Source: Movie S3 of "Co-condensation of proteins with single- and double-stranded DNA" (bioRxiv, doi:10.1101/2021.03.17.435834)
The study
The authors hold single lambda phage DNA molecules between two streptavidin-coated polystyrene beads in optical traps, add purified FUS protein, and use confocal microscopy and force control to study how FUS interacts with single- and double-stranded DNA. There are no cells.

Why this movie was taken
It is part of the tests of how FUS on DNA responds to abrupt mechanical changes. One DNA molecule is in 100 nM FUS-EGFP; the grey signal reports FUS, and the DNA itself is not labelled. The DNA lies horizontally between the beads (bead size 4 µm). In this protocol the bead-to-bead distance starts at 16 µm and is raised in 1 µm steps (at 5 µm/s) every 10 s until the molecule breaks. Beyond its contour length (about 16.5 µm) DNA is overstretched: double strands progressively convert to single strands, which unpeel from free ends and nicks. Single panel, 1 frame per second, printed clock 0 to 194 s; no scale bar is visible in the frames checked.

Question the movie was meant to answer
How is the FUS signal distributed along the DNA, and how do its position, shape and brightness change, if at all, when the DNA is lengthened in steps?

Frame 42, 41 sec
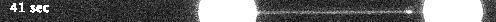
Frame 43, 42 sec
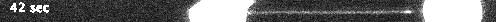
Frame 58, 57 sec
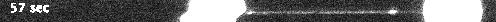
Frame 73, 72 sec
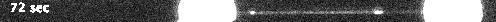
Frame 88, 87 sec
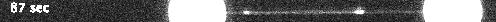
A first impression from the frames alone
Cluster brightness may reflect DNA packing more than preferential FUS binding to slack strand. Seen: outer tense strand is about half as bright per µm as the duplex coat, clusters are much brighter, and total tether signal roughly doubles by the end (a minimum, because cores are clipped). Established: tense single strand has fewer nucleotides per µm (about 0.5-0.6 nm per nucleotide) than duplex has base pairs (0.34 nm per base pair). Inference: equal FUS per nucleotide and per base pair would already make tense strand about 0.6 times as bright per µm as duplex. At the end, as much strand lies slack as tense. Rough accounting then asks for slack strand to carry only about 1.4 times the FUS of tense strand per nucleotide at minimum, so much of the contrast could be strand packed several-fold into a short length. This qualifies the reading in the notes that slack strand is the preferred substrate.

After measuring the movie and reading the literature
FUS cluster brightness is mostly packed DNA strand
On the one DNA molecule in this movie (100 nM FUS), bright spots carried an estimated 1 to 2 times as much FUS per DNA base as the taut single strand, so they look bright mainly because slack strand is packed into a short length; why any remaining excess exists was not tested.

The decisive test, unclipped counts of this movie, could not be run, and the per-nucleotide ratio was measured on one molecule only. Within those limits the reader's point holds at 100 nM FUS and appears to fail at low FUS.

When lambda DNA is overstretched from its ends, one strand bears the load while its partner hangs slack and gathers with FUS into a bright cluster. Is the cluster bright because FUS prefers slack strand, or because much strand sits in a small space?

The observation is there. Tense strand is 0.48 times as bright as duplex; the other two overstretching movies give about 0.56 and 0.6. Clusters reach 1000-1300 units per column against 150, and total signal rises 1.86-fold. Half the core pixels are saturated. Segment lengths convert to lambda's length within about 3% on 8 of 10 plateaus, so released nucleotides can be counted.

Per nucleotide the contrast shrinks. After a clipping correction, slack strand carries 0.97-1.58 (right cluster) and 1.22-2.05 (left) times the FUS of tense strand, at or below 2.05 in 18 of 18 cluster-plateaus. Evidence against precision: the ratio falls as clusters grow, uncorrected right values are below 1 in 5 of 9, and the assumed coat under the cluster moves the final value from 0.93 to 1.69.

The source paper largely did the proposed check with calibrated counts: about 0.059 FUS per nucleotide in condensates at 100 nM, linear in nucleotides, read as a single layer. Its Fig. S2 shows tense strand at about half of duplex. Combining these, which I did not find done in the parts read, gives a slack/tense ratio of about 1.8. That exceeds the movie's value for large clusters, suggesting my correction is too small. Even so, packing remains the larger factor, and the reader's refutation condition, many-fold more FUS per nucleotide, is not met at 100 nM.

The same arithmetic gives about 7 at 10 nM and 17 at 5 nM, where tense strand is invisible in the one kymograph shown. These are hand-read values from two experiment types, and the 5 nM point is near background. No movie tests this.

What causes any remaining excess is untested. Tension could weaken binding, as SSB studies hint, or FUS-FUS contacts could raise occupancy; FUS binds RNA cooperatively.

The main conclusion is therefore ordinary and mostly in the source paper. What is left is the ratio itself and its apparent dependence on concentration. Fig. 4, which uses the same stepping protocol, was not opened.

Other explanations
1. Slack strand preferred many-fold (over 3) at 100 nM. For: clipping hides counts, and my correction is a minimum. Against: 18 of 18 corrected cluster-plateaus at or below 2.05 on one molecule, and paper-derived 1.8 from unclipped counts. Probability 0.08.
2. No preference per nucleotide (0.8-1.3). For: right cluster 0.97-1.15 in 6 of 9 plateaus. Against: 3 of 9 right and 7 of 9 left plateaus above 1.3 or close to it; paper-derived 1.8-2.2 at four of four concentrations from 30 nM. Probability 0.25.
3. Multilayer FUS in clusters. Against: paper's linear scaling and one FUS per 12.4 nt at saturation. The positive intercepts are not explained. Probability 0.05.
4. Display artefact. Clipping distorts clusters but not the tense/duplex ratio, whose pixels are unclipped; 3 of 3 overstretching movies show a dim tense strand. Rejected for the line ratio, not for the exact cluster values.
5. Tension weakening binding versus condensate contacts strengthening it, as cause of the excess: not separable here.

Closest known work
Nearest is the source preprint itself (opened): FUS per nucleotide in condensates (Fig. 5) and line density on tense strand (Fig. S2). Left as new: only the division of one by the other, and how that ratio changes with FUS concentration.
PMC4551922 (passages read): FUS binding, ssDNA Kd 280 nM, dsDNA 1200 nM, cooperative on RNA. Same protein; no tension, no condensate comparison.
PMC7897507 (passages read): E. coli SSB at fixed tension; higher tension favours fewer nucleotides per protein. Same tension question; different protein that wraps DNA.
PMC4652220 (passages read): SSB-coated ssDNA condenses within one molecule. Same packing idea; no slack/tense comparison seen in the passages.
PMC13255724 (abstract only): RPA-ssDNA co-condensation.
The journal version of this paper was not found in my searches and was not read.

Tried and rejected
Censored Gaussian row fits: they underestimated even the unclipped duplex line and did not consistently raise cluster areas above the clipped sums (for example 696-988 vs 930-1138), so they went against a large clipping loss but were not trusted. The censored-noise correction used instead raises cluster excess by about 10-20%.
Duplicate frames: none. Bleaching: tense and duplex signals stable for most of the run; the late fall in tense signal to 113-125 is unexplained.
Per-nucleotide ratio in S1 and S2: not attempted.
No prior slack/tense per-nucleotide comparison turned up in the literature searches, which cover openly licensed papers by title and abstract only.

